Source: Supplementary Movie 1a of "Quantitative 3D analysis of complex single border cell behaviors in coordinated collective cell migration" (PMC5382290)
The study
The authors film border cell clusters in live, isolated Drosophila egg chambers by confocal microscopy and build software (CCMToolKit) to segment, track and measure each cell in 3D. A cluster has a pair of polar cells surrounded by border cells, and lies among large nurse cells.

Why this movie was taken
It illustrates the reconstruction of one wild-type cluster over time. It shows computed surfaces, not raw fluorescence. Cluster cells expressed PH-GFP (membrane) and histone-RFP (nuclei); nurse cell and oocyte membranes probably carried Lyn-tdTomato (three-marker line). Each colour is one tracked cell's surface; in the paper's matching figure, nuclei are black, polar cells light and dark grey, and nurse cell surfaces red. The white box outlines the volume; the small box at upper right appears to be the same volume from another angle. No clock or scale bar; stacks in the study were taken every 1 to 1.5 min, with 0.33 µm voxels after processing.

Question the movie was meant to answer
Can each cell and nucleus be followed through time, and how do the position and shape of the cells and cluster change?

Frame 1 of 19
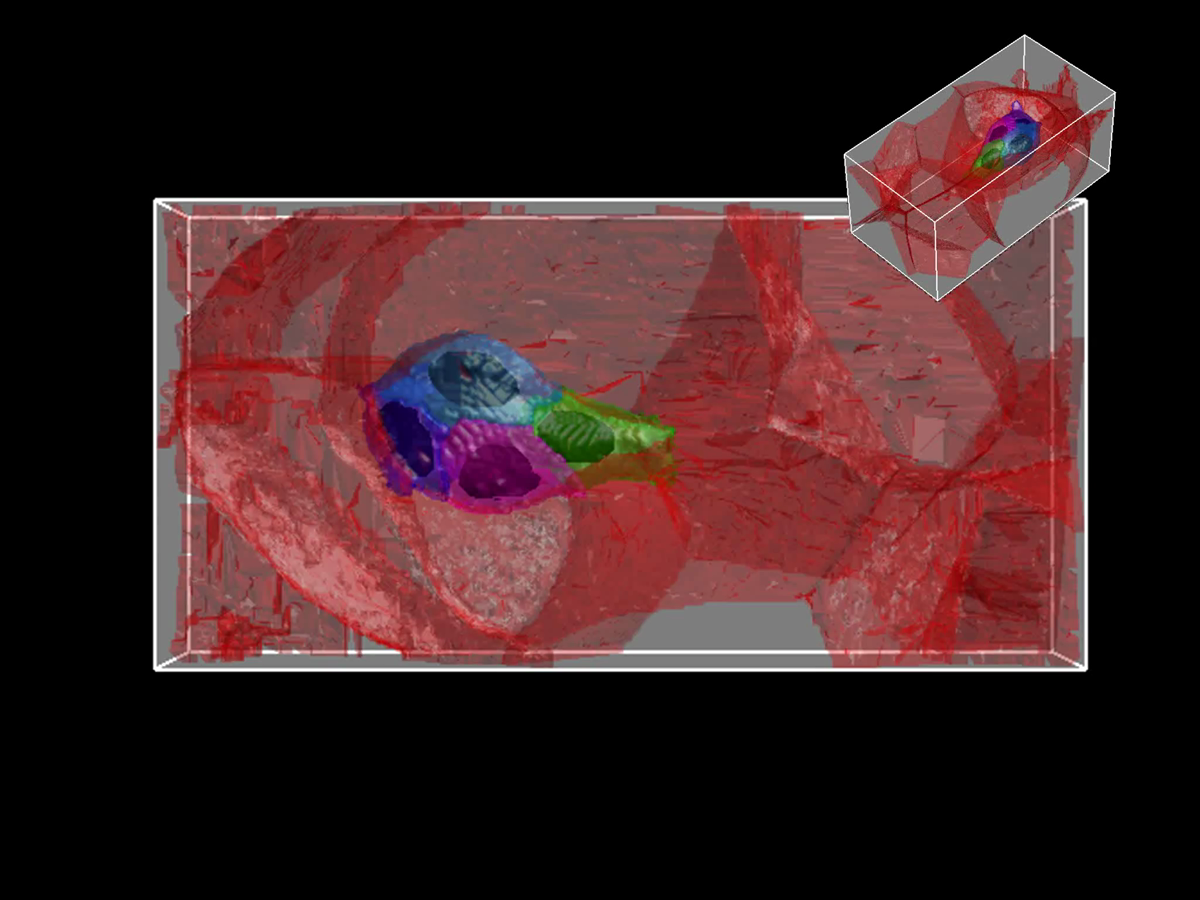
Border cells leave the anterior follicle epithelium of the Drosophila egg chamber as one cohesive group and squeeze between giant nurse cells to the oocyte. In other work, the central, non-motile polar cells secrete Unpaired, and JAK/STAT signalling makes their neighbours motile. PVR and EGFR then read oocyte-derived ligands and bias Rac-driven protrusion toward the front, while E-cadherin grips nurse cell membranes and couples front to rear. The open question is what each cell contributes, since members can change shape and trade places inside a moving group. Tracking every cell and nucleus in 3D makes that measurable.

Here the cluster is compact and already polarised, wedged among nurse cells whose membranes fit closely around it. Four border cells are visible, each with its own nucleus, packed without gaps. One cell forms a tapering end that points along the long axis into the junction between nurse cells, its nucleus set back behind a blunt tip, whereas the cells at the opposite end are broad and rounded. The tapered cell is probably the leader and its direction probably posterior, though a single frame shows no movement. The two polar cells lie hidden in the core: the study's nuclei-only view of this cluster places their small nuclei one ahead of the other, ringed by these four, so there are no further border cells. Four is at the low end of the usual four to six [PMC13128136].

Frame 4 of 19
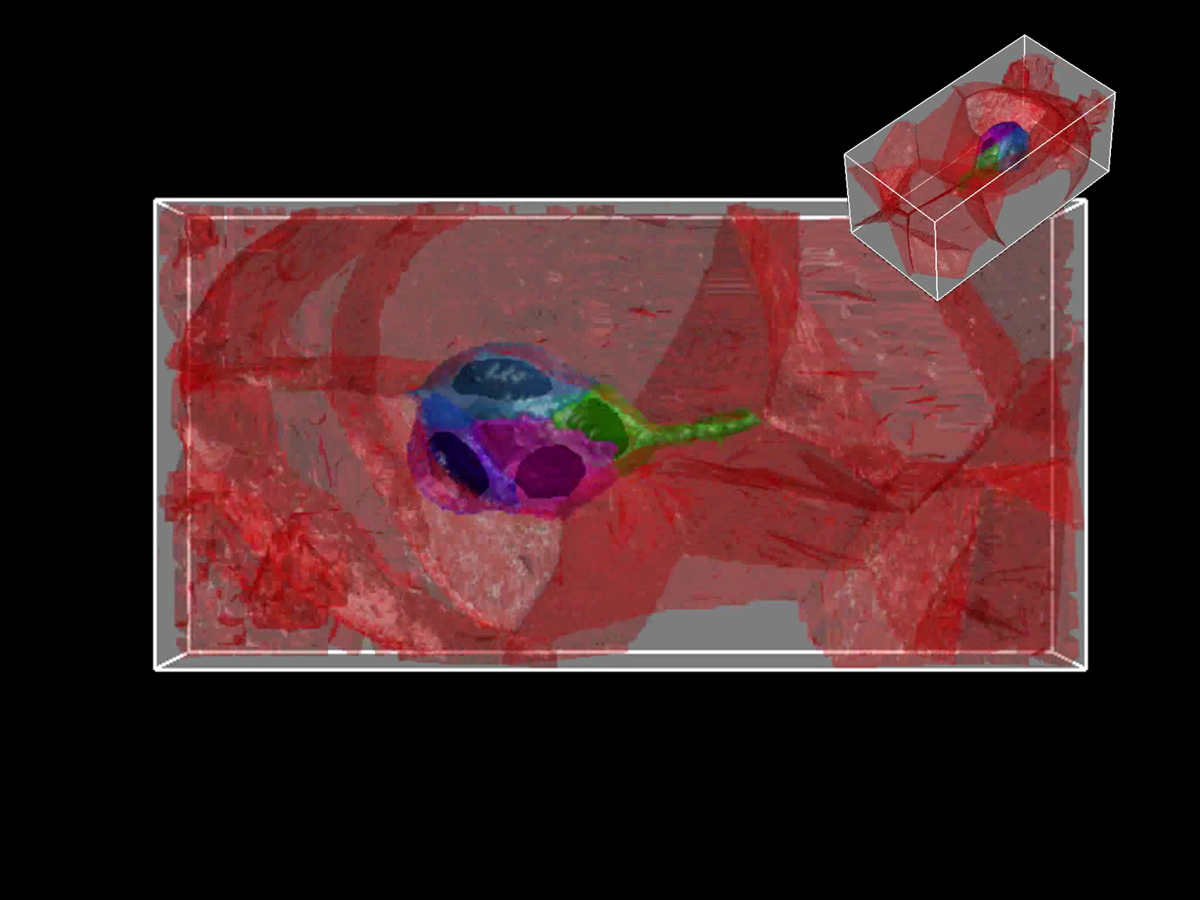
The leader cell is probing ahead while the rest of the cluster catches up, so the tapered cell's leading role is now supported by movement. Over about 3 to 4.5 minutes its blunt front narrows to a slender process, which lengthens most sharply in the last step, toward the next nurse cell junction. Its nucleus advances far less and stays at the base, so this is protrusion rather than transport of the whole cell body. Rac-driven actin assembly probably pushes the process out, with E-cadherin gripping nurse cell membrane, though neither is labelled.

The rear moves too: the rearmost cell and its neighbour carry their nuclei forward roughly twice as far as the leader's, and the cluster body shortens and rounds up. A small trailing point is drawn in by the end, as expected if myosin contracts and rear adhesions release. Adhesion between the cells could transmit pull from the front, but these surfaces cannot separate pulling from rear contraction. The visible cells keep their order.

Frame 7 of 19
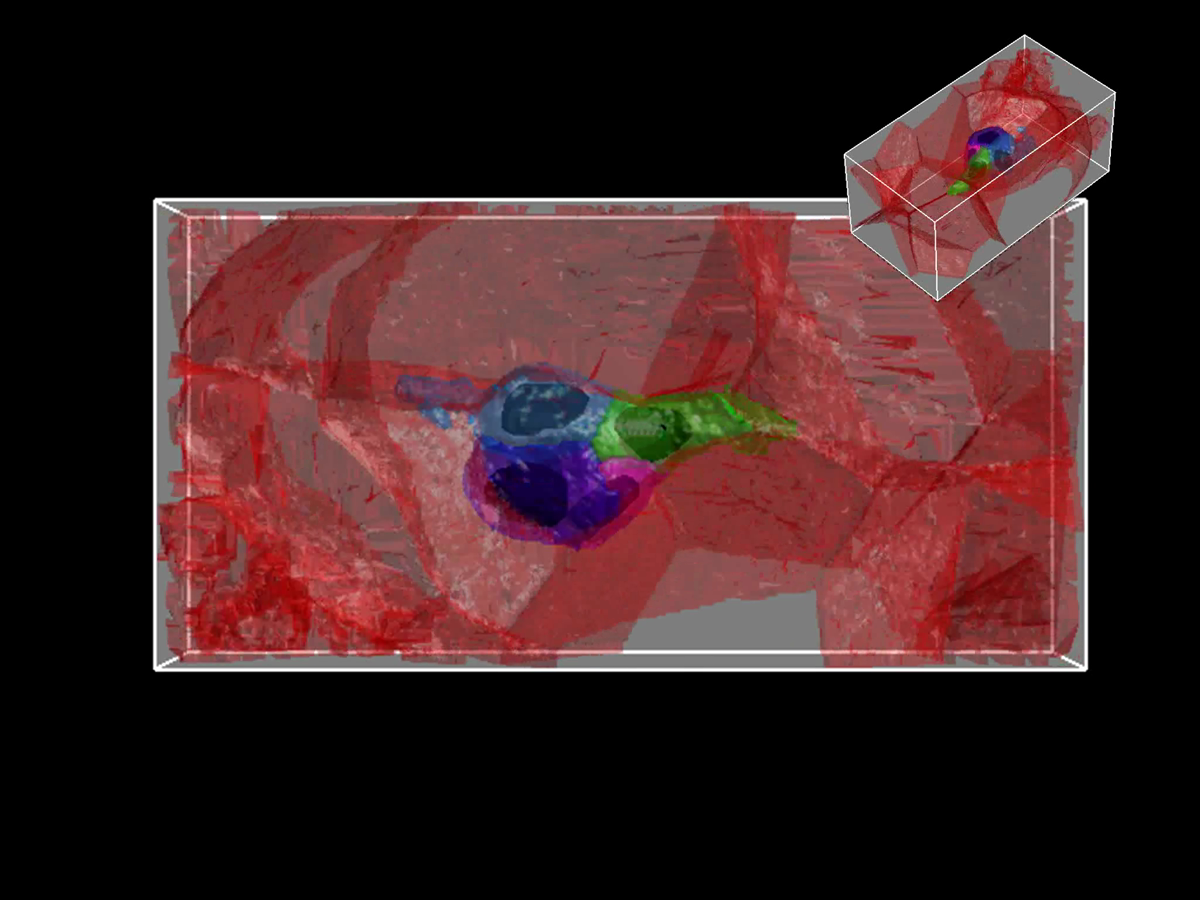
The leader cell is moving its body into the path it opened, turning a probe into transport. Over another 3 to 4.5 minutes its slender process thickens into a broad front and its nucleus enters the widened base, advancing more than the tip. This fits an anchored protrusion that Rac-driven actin broadens while contraction and adhesion bring the body forward; nurse cell resistance may also limit the tip.

The followers advance unevenly: the rearmost cell's nucleus moves about a third further than the leader's, the lower cell's keeps pace with it, and the upper cell's stalls, then moves. The rear cell also spreads over the near side of the lower cell, partly covering that cell's nucleus. Its nucleus gains only a little on that neighbour's, so this looks like shape change or slight rolling, not an exchange of places.

By the second step a rearward extension appears along a nurse cell junction, reaching behind the cluster's earlier edge, so rear release was not lasting. It belongs to the upper follower, matching that cell's surface and arising at its rear, and by the end the surface is broken into pieces. It is probably a backward protrusion that is already thinning, although a tether missed earlier by segmentation is possible.

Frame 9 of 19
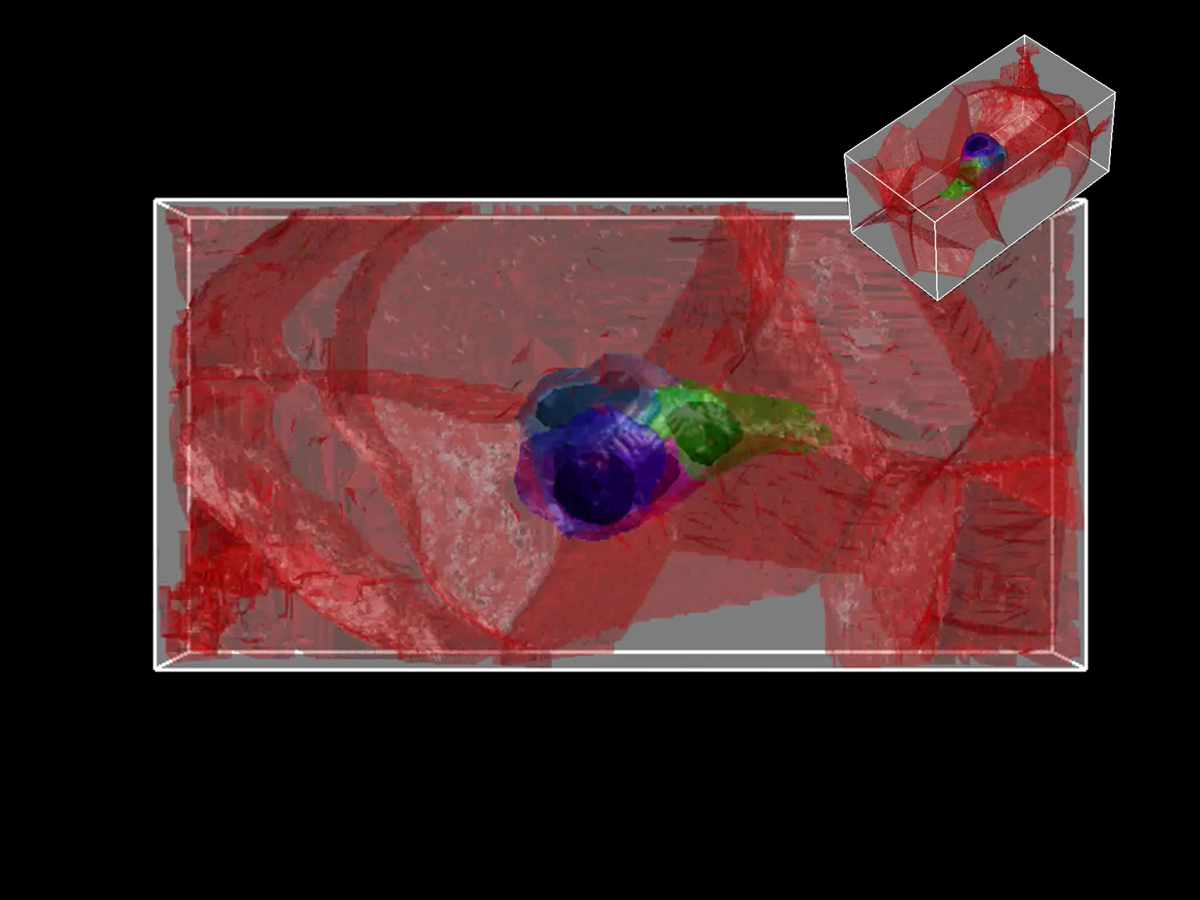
The cluster is now moving as a whole, and its rear has let go for the moment. The upper follower's rearward extension is gone by the first step, within about 1 to 1.5 minutes, and the trailing edge then advances steadily. Fast retraction, probably by myosin contraction and adhesion release, would explain this, although loss of a thin process by segmentation remains possible.

The leader's nucleus moves forward about one and a half times as far as its tip, in two similar steps, so its front process shortens while staying extended. This looks like an anchored protrusion still being used for traction.

The followers take turns: the rearmost cell's nucleus outpaces the leader's, while its upper neighbour's stalls, then jumps forward. The rearmost nucleus thereby overtakes that neighbour's in the first step and stays narrowly ahead, and its cell spreads over both followers. As the upper nucleus jumps it becomes long and bent, and its front end lies inside a bulge toward the leader, so the upper cell is stretching forward around its nucleus. Rolling or local rearrangement is therefore now likelier than I suggested earlier, but the leader keeps its position.

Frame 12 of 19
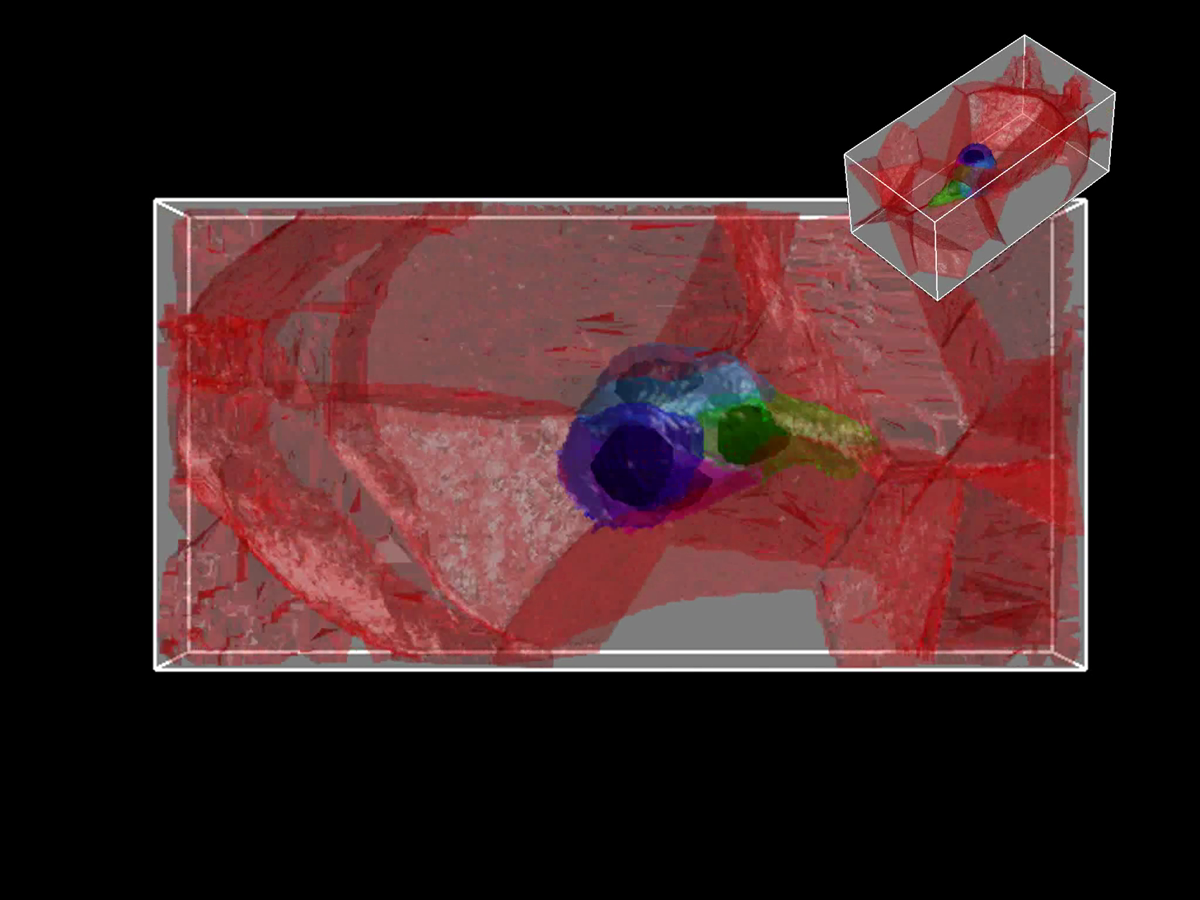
The cluster is now advancing by reach, pause and pull. In the first step the whole group moves; next the leader's tip advances while all four nuclei stall; then the tip holds and the nuclei come forward. That order suggests the front gains a new grip before contraction and cell-cell adhesion bring up the bodies. The leader's front stays about as wide as before and pauses for one step close to a junction between nurse cells. In other work, such multi-cell junctions offer extra space, but resistance there could explain the pause, and so could a locally shallower attractant gradient, which modelling predicts where extracellular spaces meet [PMC13128136].

The upper follower, which made the earlier rearward extension, again puts out a short process backward along a nurse cell junction, then draws it in as its nucleus jumps forward. Grip and release at the rear therefore seem to repeat in the same cell.

That nucleus moves about one and a half times as far as the leader's and roughly twice as far as those of the other followers. It passes the rearmost one again, while its cell spreads along the leader's flank. This reversal favours shuffling or rolling over lasting exchange.

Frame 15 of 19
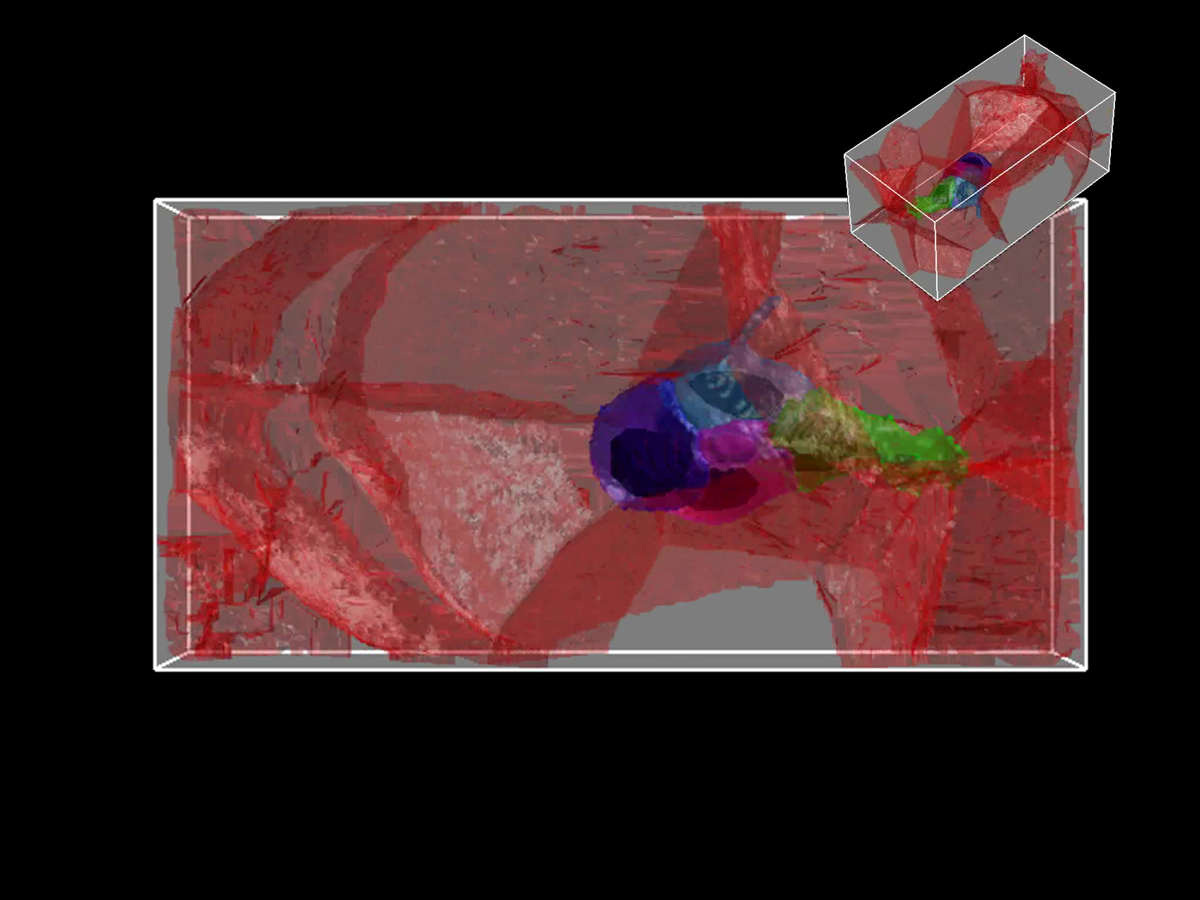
The leader cell is pushing through the nurse cell junction where it had paused, and the cluster stretches behind it. Its tip advances faster with each step, ending at the next junction, and its nucleus follows about three-quarters as far. So the earlier pause was temporary, and this looks like transport of the cell, not a probe. Widening space at the junction and Rac-driven actin could explain the speed-up.

The followers split. The upper cell's nucleus gains even more than the leader's, mostly in the first step, and draws ahead of the lower cell's, while its flank sends a thin process sideways along another nurse cell junction, probably exploring a competing path. The rearmost cell pulls out two short rear points, which vanish as it rounds up. In that last step its front lobe also withdraws from over its neighbour and its nucleus slips back. Its trailing edge still moves forward, so this is probably a shortening of the cell from both ends, or rolling, and not backward travel of the whole cell.

As the leader moves off, the lower cell is exposed between it and the rearmost cell. A second nucleus-like body beside its nucleus coincides with the front polar cell's nucleus in the study's nuclei-only view, so it is most likely that polar cell, seen through the lower cell. Visible neighbour contacts change, though the leader stays in front.

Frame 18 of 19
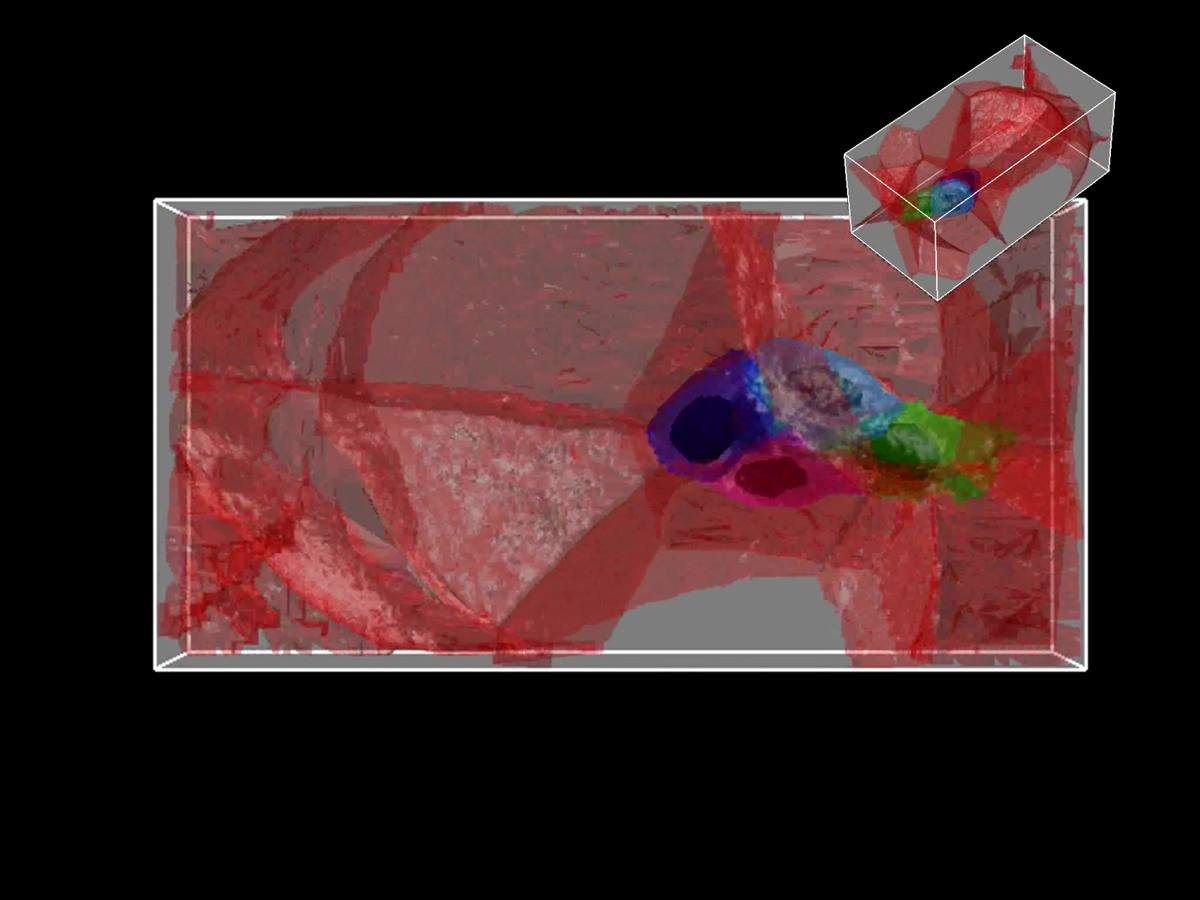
The cluster is passing through the nurse cell junction as a longer, narrower file: the upper follower closes on the leader, but the rear and lower cells do not, so the stretch persists. In the first step all four nuclei move well forward, and the upper cell withdraws its side process as its nucleus jumps ahead, as expected if the main path wins over the side branch. In the second, the leader's tip and nucleus carry on while the follower nuclei nearly stall. In the third, the tip nearly holds while the upper nucleus and the rear edge come forward, another reach-and-pull cycle.

The leader's nucleus gains more than its tip, and its front broadens into uneven lobes beyond the junction, perhaps testing several grips. The rear cell's nucleus recovers its backward slip and its trailing end tapers where nurse cell membranes meet behind it, suggesting that they close the path.

The upper cell now spreads across the centre, over the polar cell exposed a few minutes earlier. Contacts shift, but the leader keeps its place.

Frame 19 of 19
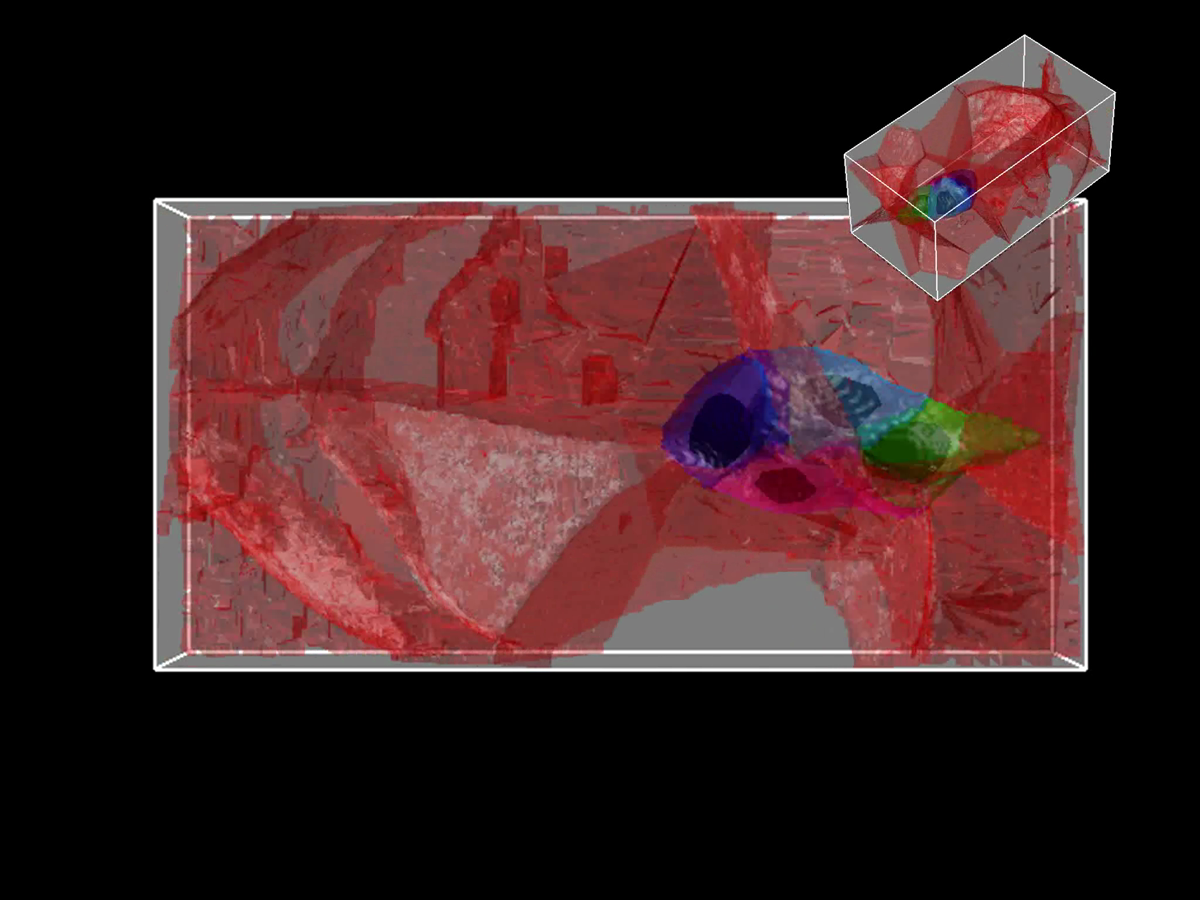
The cluster ends the movie with reach and pull in the same step. The leader gathers its uneven front lobes into one pointed process extending into the next nurse cell junction. Its nucleus advances about half as far as the tip, so this is mainly protrusion, and probably one grip has won over the others, as Rac-driven actin focused on a single front would allow.

All three follower nuclei move forward about as far as the leader's and the trailing edge follows, consistent with contraction and adhesion bringing up the bodies without yet shortening the file. The lower cell also stretches a thin end beneath the leader's base, so followers may add traction of their own rather than being only towed.

The new blocky nurse cell surfaces behind the cluster are probably segmentation errors, not membrane remodelling. Across the movie, followers shift contacts while the leader keeps its place. The polar cells stay covered here, but the nuclei-only view shows them still in the core, one ahead of the other in the same order as at the start.

